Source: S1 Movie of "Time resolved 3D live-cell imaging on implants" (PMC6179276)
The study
The authors build an in vitro model of a dental implant, a titanium cylinder (3 mm diameter, 3 cm long) colonised by primary human gingival fibroblasts and embedded upright in clear PEGylated fibrin hydrogel in a glass tube. They image it repeatedly by scanning laser optical tomography (SLOT), using a live/dead staining.

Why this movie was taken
It is the 3D view of the sample given toxic chlorhexidine (400 µM) in the medium on top of the gel; the caption does not name the treatment, but the text cites the movie for this sample. Only DRAQ7 (red), a DNA dye that enters cells with compromised membranes, is shown, rendered on white; the cylinder itself and the live-cell dye are not shown. Time points run from 0 to 63 h in 7 h steps, with 0 h being the first DRAQ7 scan. The printed clock reads 0 h in both the first and last frames, and the last view is closer, so the clock does not run just once from start to end and the viewpoint changes. No scale bar.

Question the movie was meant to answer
Where on the implant are membrane-compromised cells, and does their distribution change over time?

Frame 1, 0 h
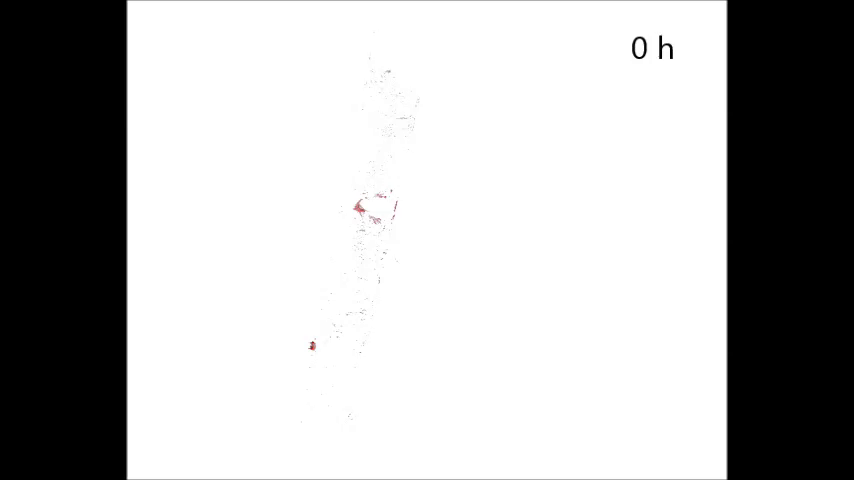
Primary human gingival fibroblasts, the collagen-producing cells of gum connective tissue, coat a titanium cylinder standing in PEGylated fibrin, a clear hydrogel that mimics the soft tissue around a dental implant. Healthy fibroblasts adhere and spread on the metal, and their intact plasma membranes exclude DRAQ7, so living cells are invisible here. Once a membrane fails, the dye reaches nuclear DNA and marks the cell. Chlorhexidine, a cationic antiseptic known to disrupt lipid membranes, must diffuse from the overlying medium through the gel, so the experiment asks where along the implant cells lose integrity and whether death spreads from the medium side.

At this first scan, few cells appear compromised: sparse DRAQ7 specks, probably single dead cells or small groups, trace the surface of the unseen cylinder along much of its length. The strongest signal forms a broken ring around the implant partway along, with one compact cluster on its flank farther down. The ring could be cells damaged at a gel boundary, or dye and debris trapped there; this frame cannot decide. These scattered deaths may reflect seeding and embedding rather than the drug, and without the live stain, unmarked stretches could hold living cells or none.

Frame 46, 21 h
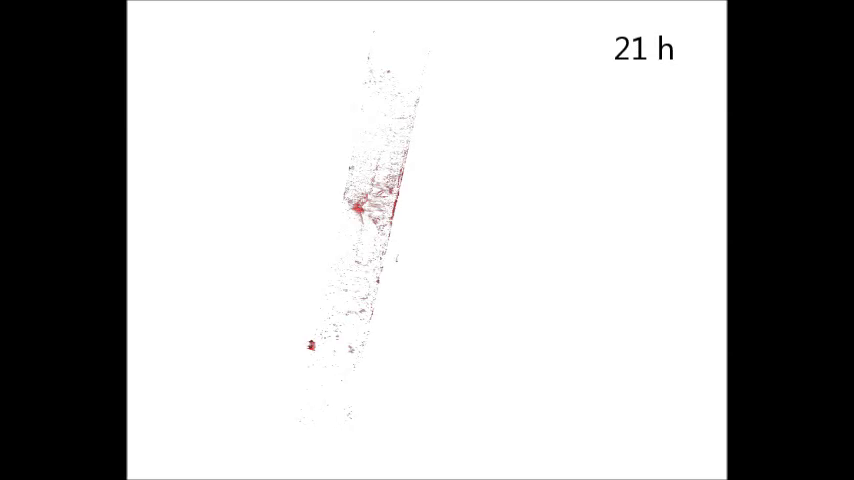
The fibroblasts are losing membrane integrity in sequence along the implant. By 7 h new DRAQ7-positive cells appear mainly on the upper stretch, with fewer scattered ones farther down; by 14 h they reach the upper border of the ring, and by 21 h label shows across the space it enclosed and thickens along the flank below. That advance fits chlorhexidine diffusing down from the medium, assuming the upper end in this view is the medium side. Using the 3 mm diameter as a rough scale, it covers several millimetres, plausible for a small molecule in a hydrated gel over this time. DRAQ7 penetration could create a similar front if the dye also enters from above.

The label inside the ring is streaky and sparser than that around it. With the metal not drawn, the view may pass through one wall of the cell layer to the other, so these cells need not lie within the ring; they could have died on the opposite side at the same depth. The ring itself hardly grows, as expected of damage that preceded the front. The lower flank cluster and the far end barely change, so earlier damage persists there while the new wave has yet to arrive.

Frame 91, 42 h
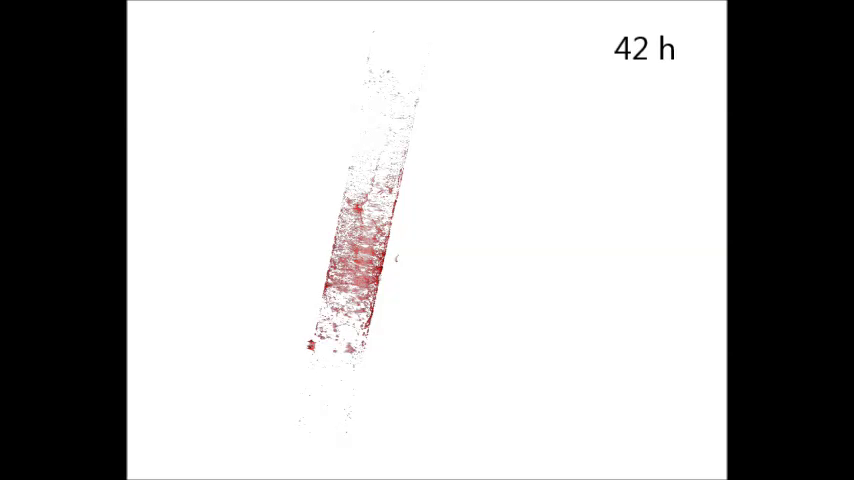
The wave of membrane failure has swept down the implant and now involves most of the layer below the former ring. Between 21 and 28 h DRAQ7 enters cells in the largely unmarked patch just below the ring. By 35 h a dense sleeve of compromised fibroblasts reaches toward the lower flank cluster, and by 42 h it mainly thickens at its lower end. This sequence strengthens the case for a toxic front moving downward, though slow DRAQ7 entry remains possible.

The front does not move as simple diffusion would predict. By the diameter scale it travelled about 0.2 mm/h down to the ring, about 0.4 mm/h over the next 3–4 mm, and slows only after about 35 h. The slowing fits diffusion over a growing distance, or a dwindling supply of intact cells; the earlier speeding up suggests that cell density, sensitivity or a delay between exposure and membrane failure also shapes the front. Beyond the cluster, labelling stays sparse: either few fibroblasts settled there, or the survivors have not been reached. Upper-stretch and ring signal weakens slightly, perhaps as dead nuclei lose DNA, cells detach or dye bleaches; it does not indicate recovery. The crosswise streaks may be fibroblasts aligned around the cylinder, if tomographic streaking does not exaggerate them.

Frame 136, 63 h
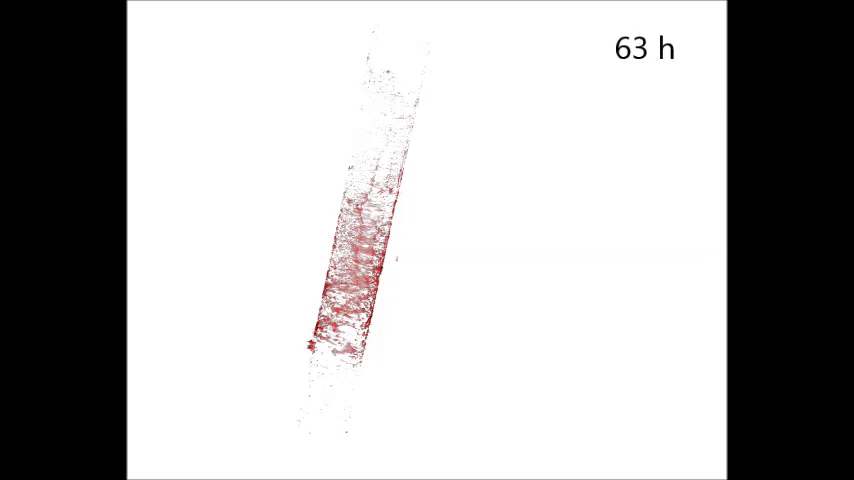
The toxic front has kept moving down the implant, and fibroblasts in the gap above the lower flank cluster now lose membrane integrity. DRAQ7 labelling there rises modestly by 49 h and most clearly by 56 h. By 63 h it has thickened along the flank until it meets the cluster, with little further advance. This stretch evidently still held intact cells at 42 h, so the earlier slowdown was not simply a shortage of cells to kill; a longer diffusion path fits better, although delayed dye entry remains possible.

Behind the front, the dense patch of the former ring and the sleeve just below it become paler, while the labelled area around the ring dips by 49 h and then holds steady. That probably reflects DNA breakdown or detachment of long-dead cells, or bleaching, rather than repair, and it does not keep removing cells from the record.

Just past the cluster only scattered specks appear, and the far end remains sparse. Such an abrupt limit may mark the edge of the cell layer, but survivors beyond the drug's reach would look the same; only the live stain could separate these.

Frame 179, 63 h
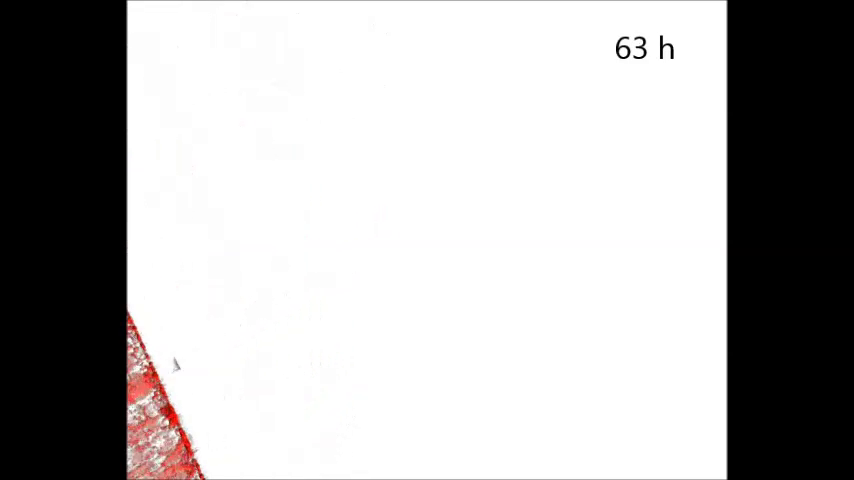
No further cell death is recorded here: the clock stays at 63 h while the viewpoint turns and closes in, so the stronger-looking DRAQ7 signal does not mean more fibroblasts have lost membrane integrity.

The moving view shows where the compromised cells are. They form a thin, patchy shell on the implant surface, seen edge-on as a narrow dense rim, and the gel beside it is almost free of label apart from one isolated speck that could be a stray cell or debris. Most fibroblasts that died were therefore probably still attached to the metal; any intact cells that had moved into the gel would be invisible here.

As the view turns, the former ring and the streaky label seen inside it slide in opposite directions, so they lie on opposite walls of this see-through shell. The ring therefore probably encloses a sparsely labelled patch, and the dead cells seen within it belong to the other side. Fine specks and broader crosswise patches elsewhere may likewise be two walls superimposed. The patches are probably crowded dead cells whose nuclei merge at this resolution; they mostly stop at the surface, which modestly favours real cell groups over streaking, although signal thresholding could hide faint streaks.

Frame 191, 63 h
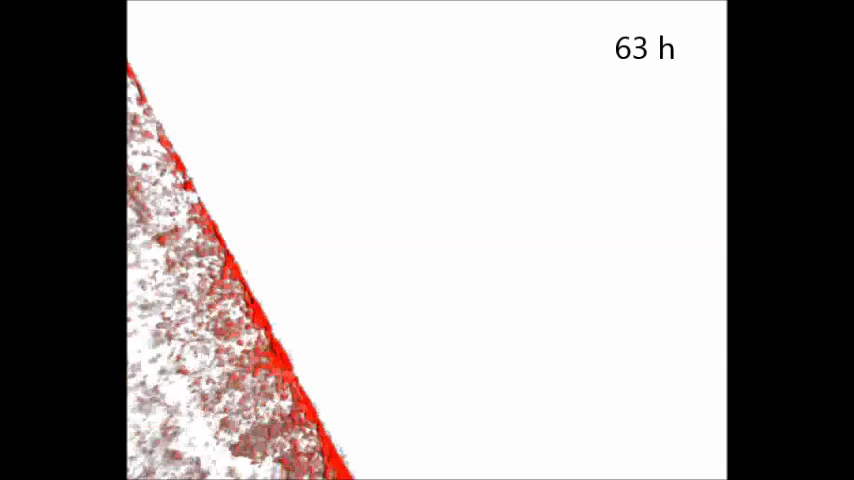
No further death is recorded, because the clock stays at 63 h and only the viewpoint moves, showing how uneven the final damage is over the implant surface. In the part now in view, membrane-compromised fibroblasts appear mostly as fine, separate DRAQ7-positive specks, probably single nuclei or small groups, with broad unmarked areas between them. The crowded patches seen just before lie nearer the margin or have passed out of view.

The gaps could be bare metal, dead cells that have detached or lost their DNA, or living fibroblasts that still exclude the dye; only the live stain could tell. The dense rim need not mean more death there, since looking along the shell stacks many labelled cells in one line of sight.

The gel alongside stays almost unlabelled, which again places the detected dead cells at the implant surface. The isolated speck noted earlier has now left the view, but it had been in the same place beside the implant since 7 h and turned with the sample. It is therefore a real object held in the gel rather than a rendering artefact: perhaps a stray cell that lost integrity, or dye-binding debris.

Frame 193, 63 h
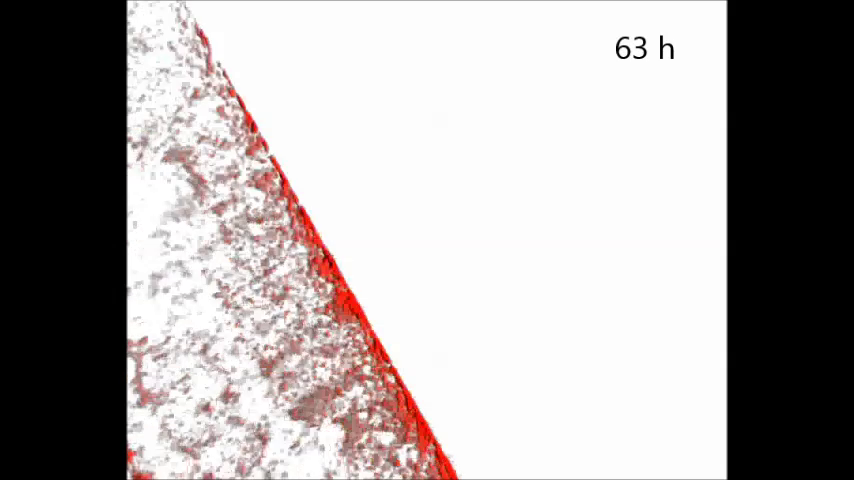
No new cell death can be read here: the clock still shows 63 h and only the viewpoint turns, so this is the same final damage seen from another angle. Compromised fibroblasts keep their arrangement as the view shifts. The compact DRAQ7-positive patch near the margin travels with the surface and moves away from the edge, while a dense wedge that formed part of the rim now lies just inside it. Such consistency suggests that these are crowded dead cells fixed to the implant surface, probably where seeding was denser, rather than effects of one viewing angle.

The rim breaks into short segments toward one end of the view, where the specks on the adjoining surface are also paler and sparser. Since the edge-on view should stack labelled cells there too, this probably reflects fewer DRAQ7-positive cells locally. Whether they are fewer because cells survived, detached or never settled remains open.

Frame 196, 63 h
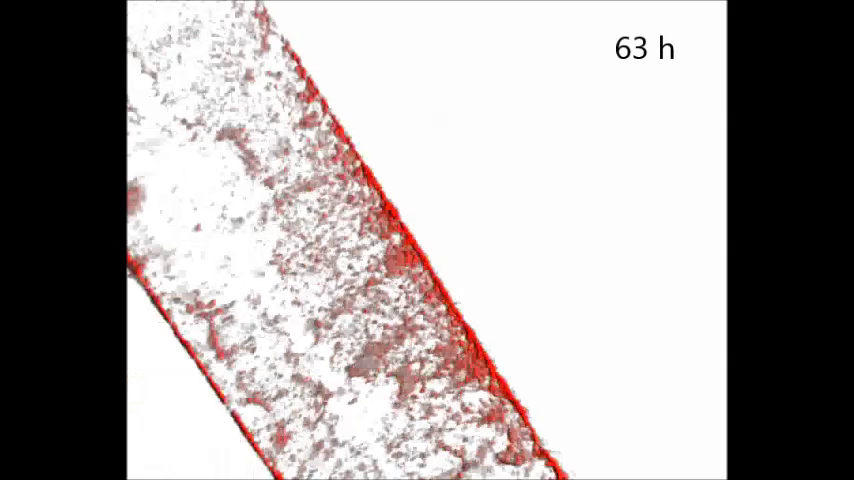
No new cell death can be read here, since the clock stays at 63 h, but the turning, wider view now takes in both flanks of the implant and shows that membrane-compromised fibroblasts lie on both. The DRAQ7-positive shell forms a thin rim along each margin with nearly unmarked gel outside, so cell death is not confined to one face.

The damage is nonetheless uneven around the circumference. Crowded patches and closely packed specks lie toward one flank, while a large, nearly unmarked area toward the other keeps its place among the neighbouring patches as the surface turns. Chlorhexidine diffusing down through surrounding gel should reach all sides at a given depth at roughly similar times, so this asymmetry probably reflects uneven seeding or local detachment more than drug arrival. Surviving cells in the gap remain possible without the live stain.

The thick wedge at the rim opens into a paler, patchy surface as it turns inward, supporting the view that edge-on stacking exaggerated its density.

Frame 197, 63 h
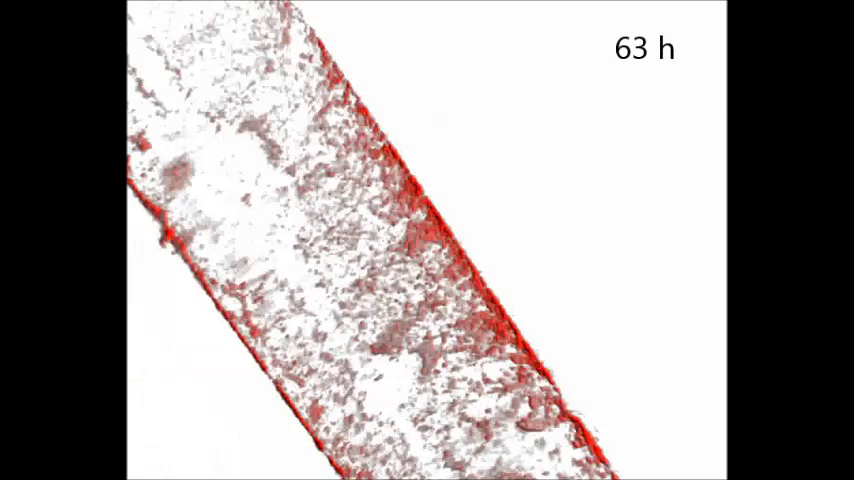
No new cell death can be read here: the clock remains at 63 h and the view shifts along and around the implant. The change brings the far side of the large unmarked area into sight, and a rim of DRAQ7-positive fibroblasts borders it there too. The area is therefore a bounded gap within the layer of dead cells rather than an entirely unaffected side. With compromised cells around it, chlorhexidine probably reached it, which makes missing or detached cells likelier than a large island of survivors, although only the live stain could confirm this.

A blurred compact patch that seems to lie in the gap shifts against the turning surface while the elongated patch on the gap's other side moves with it. The blurred patch is therefore probably a group of dead cells on the opposite wall, seen through the gap, which again suggests that the gap itself is nearly empty.

Beside the gap, a small labelled clump projects from the rim into the otherwise clear gel. It could be a cell aggregate, or a piece of dead cell layer lifting off the metal, which would fit detachment; a single time point cannot show peeling.

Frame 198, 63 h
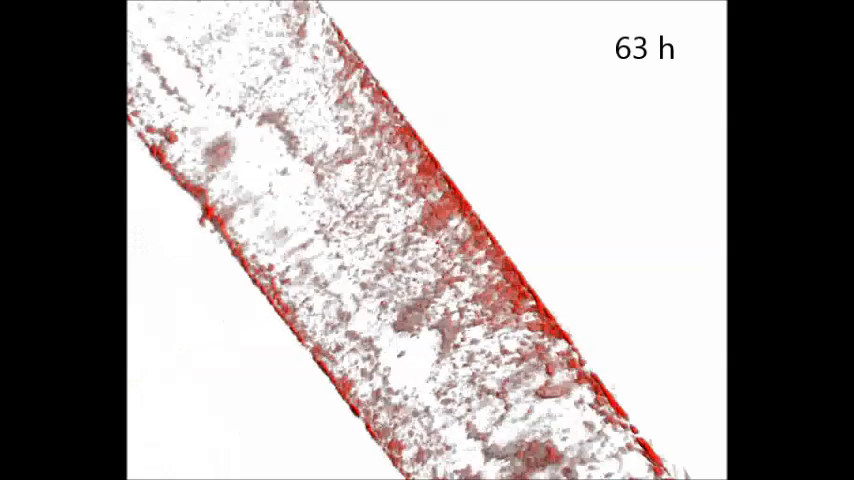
No new cell death can be read here: the clock stays at 63 h, and the view mostly slides along the implant with slight turning. Membrane-compromised fibroblasts keep their positions relative to one another, and another crowded DRAQ7-positive patch comes into view beyond a sparsely marked stretch. Death therefore does not simply fade along this part of the implant; crowded and sparse areas alternate, which fits patchy seeding or cell loss better than a smooth drug gradient alone.

A second, smaller gap is now clear, almost empty and bordered on one side by two dense patches, much as the large gap has compact patches at its edge. One possibility is that the cell layer contracted or peeled away from these spots and bunched up beside them, but uneven seeding could give the same pattern.

The rim is broken and slightly stepped near the newly exposed end, perhaps where the layer is discontinuous or partly lifted. The projecting clump remains joined to the opposite rim, so it is probably not free debris.

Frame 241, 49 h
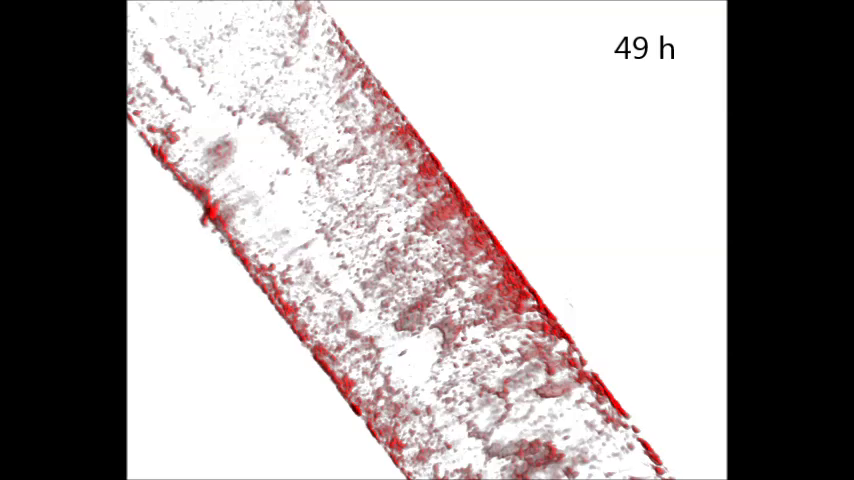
The clock now runs backward from 63 to 49 h with the view held still, so no cell is recovering; read forward, the frames show a cell layer here that had mostly lost membrane integrity by 49 h and changed hardly at all afterward. DRAQ7-positive patches and both rims keep their positions, and the labelled area and intensity of both flanks are nearly the same at 49 and 63 h. The wave had therefore passed through this stretch by 49 h, and the dead nuclei then stayed in place and kept their stain for at least 14 h, with little sign of DNA loss, detachment or bleaching here.

Both gaps are already present at 49 h with nearly the same outlines, and even the speck inside the smaller one stays put. The projecting clump is also already joined to the rim. Any peeling or bunching of the fibroblast layer therefore happened mainly before 49 h, if at all, so ongoing detachment late in the experiment now looks less likely. Earlier scans are needed to separate early cell loss from uneven seeding.

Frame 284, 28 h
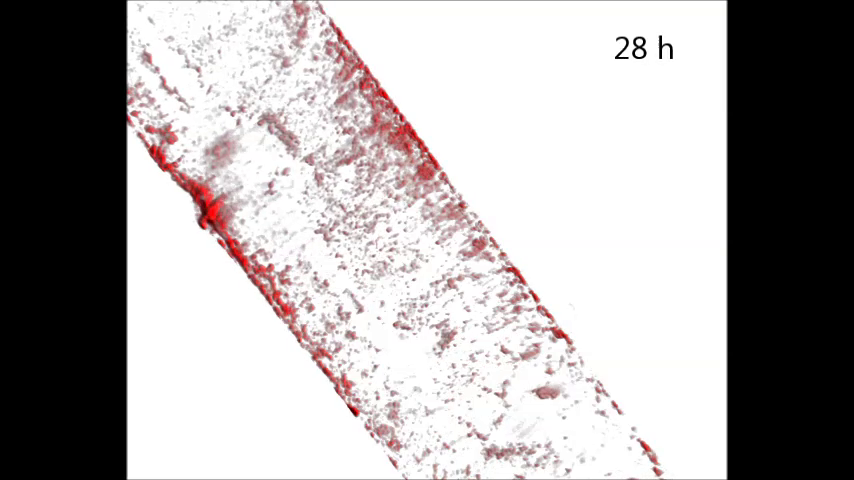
The clock runs back from 49 to 28 h with the view still, so read forward this interval shows membrane failure sweeping through this stretch. At 28 h the crowded flank is densely DRAQ7-positive only in its upper part. By 35 h a nearly continuous sheet of compromised fibroblasts extends well below it; 42 and 49 h mostly add cells at its lower end. The opposite flank also thickens downward by 35 h to a roughly similar depth, which fits a drug front descending around the whole implant, although slow DRAQ7 entry could do the same.

The two dense patches beside the smaller gap fill in around specks already present at 28 h, so they probably formed as resident cells died rather than by the bunching I suggested earlier. The gap gains an outline as its neighbours become labelled. The large gap stays far emptier than its surroundings and loses some faint, smeared label after 28 h, part of which may come from the opposite wall or from streaking. The projecting clump shrinks over the same time, consistent with cell loss or DNA breakdown.

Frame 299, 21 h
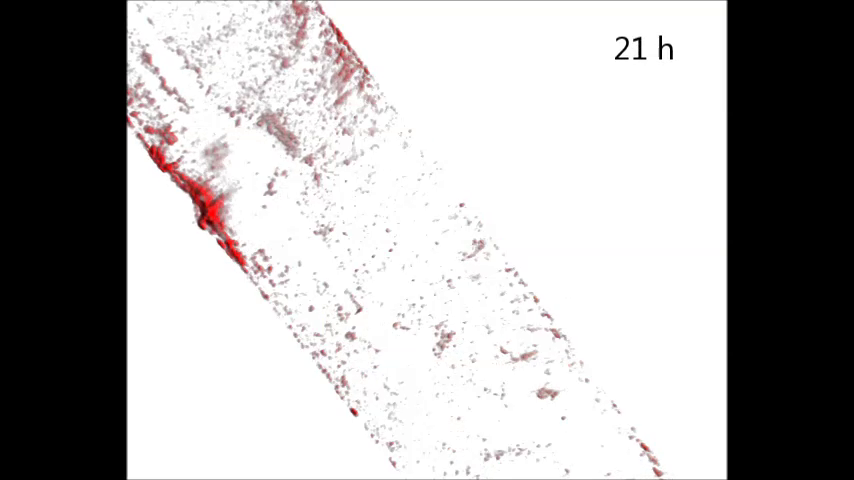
The clock steps back from 28 to 21 h with the view still, so read forward, this interval catches the front of membrane failure crossing the middle of this stretch. At 21 h the crowded flank is DRAQ7-positive only near its upper end, with a nearly unmarked surface below. By 28 h many separate nuclei have taken up dye there, and labelling along the flank extends another 2–2.5 mm, using the implant diameter as a rough scale. Much of that blank surface therefore held intact fibroblasts.

The opposite flank is already heavily labelled somewhat farther down at 21 h, around the projecting clump, and extends its rim by 28 h. That head start is confined to the clump and the rim beside it, so it may be older damage rather than a front running ahead on one side; by 28 h both rims are labelled to roughly similar depths.

Small clusters well ahead of the front keep their places, fitting earlier deaths. The large gap is emptier at 21 h and gains faint, smeared label by 28 h, so it may have held a few cells, unless the signal comes from the opposite wall or from streaking by brighter neighbours.

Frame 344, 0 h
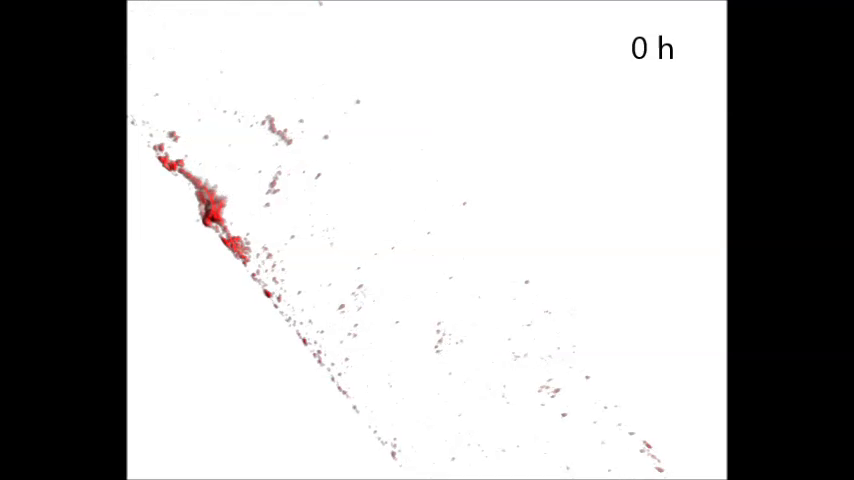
The clock steps back from 21 to 0 h, so read forward, this interval shows how the damage began. Most fibroblasts in this stretch exclude DRAQ7 at 0 h and still do at 7 h. By 14 h compromised cells appear at the upper end on both sides, and by 21 h labelling descends another 1–2 mm, by the diameter scale. Such a delay before a downward advance fits chlorhexidine diffusing through gel, although slow dye entry could mimic it. Scattered nuclei farther down barely change from 7 to 14 h but roughly double by 21 h, so the front is graded rather than sharp, perhaps because the most sensitive cells fail at lower doses.

The projecting clump and adjoining rim are already strongly labelled at 0 h, so they probably reflect seeding or embedding damage rather than drug-induced peeling. Together with the elongated patch across the large gap, they match the pieces of the broken ring seen in the first overview. The ring is therefore probably the border of this gap, with cells already dead around a patch that stays nearly empty. The gap's outline sharpens as its remaining neighbours die, which favours sparse seeding, or cell loss and bunching before imaging.

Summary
Gingival fibroblasts on a titanium implant die in a wave that moves down the cylinder, as expected if chlorhexidine diffuses through the gel from the medium above. Intact membranes exclude DRAQ7; once they fail, the dye labels nuclear DNA. In other work, chlorhexidine at 0.02% or more made gingival fibroblasts leak a cytosolic enzyme within minutes (PMC11276539). At 0 h only scattered cells and a few clusters are labelled, probably from seeding or embedding. New labelling appears in the upper stretch by 7–14 h, reaches the level of the ring by 21 h, and forms a dense sleeve below it by 35 h. The front then slows, meeting the lower cluster by 56–63 h. From ring to cluster it covers perhaps 8 mm, using the implant diameter as scale. It moves about 0.2 mm/h above the ring and 0.4 mm/h just below it before slowing; the slowing fits a lengthening diffusion path, but the earlier acceleration does not.

Views at 63 h place the dead cells in a thin, patchy shell on the implant surface, with almost no label in the gel. Turning the view shows that the ring and the label seen within it lie on opposite walls; the ring is probably the border of a gap. Rewinding the clock to 0 h shows that both flanks are reached at roughly similar depths, while some gaps stay nearly empty.

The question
Membrane-compromised cells lie almost entirely at the implant surface, on both flanks, and their distribution clearly changes. It goes from sparse at 0 h to a dense sleeve along the middle-to-lower stretch at 63 h, with sparser label above and little beyond the lower cluster. The 0–63 h overview shows the descent, the 63 h close-ups show the surface shell, and the 49-to-0 h rewind shows the same patches filling in. The movie answers where and when clearly for labelled cells. It answers the cause only partly: without the live stain, an untreated control or drug measurements, slow dye entry and uneven seeding remain possible, and survivors are invisible.

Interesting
First, the front speeds up between about 21 and 35 h before slowing, and signal fades behind it: the upper stretch and ring level lose roughly a fifth of their labelled area from their 21–28 h peak to 49 h, then hold steady. I am moderately sure of both, given 7 h steps and a rendered signal, but not of the causes. Uneven cell density, sensitivity or delayed death could shape the speed; DNA loss, detachment or bleaching the fading. Measuring the drug in the gel, and scanning a pre-killed control at the same intervals, would help.

Second, scattered nuclei become labelled ahead of the front by 21 h, which could mean that some fibroblasts fail at lower doses. Confidence is low, since handling deaths look similar. Dose-response imaging of single cells, with an untreated implant alongside, would test it.

Third, two gaps stay nearly empty while their neighbours die, and labelling stops abruptly near the lower cluster. The larger gap is bordered at 0 h by cells already dead, so sparse seeding or cell loss before imaging seems likeliest there; at the lower limit, survivors beyond the drug's reach are equally possible. Confidence is moderate for the gaps and low for the limit. Live-cell scans before treatment and at 63 h, plus longer imaging, would decide.

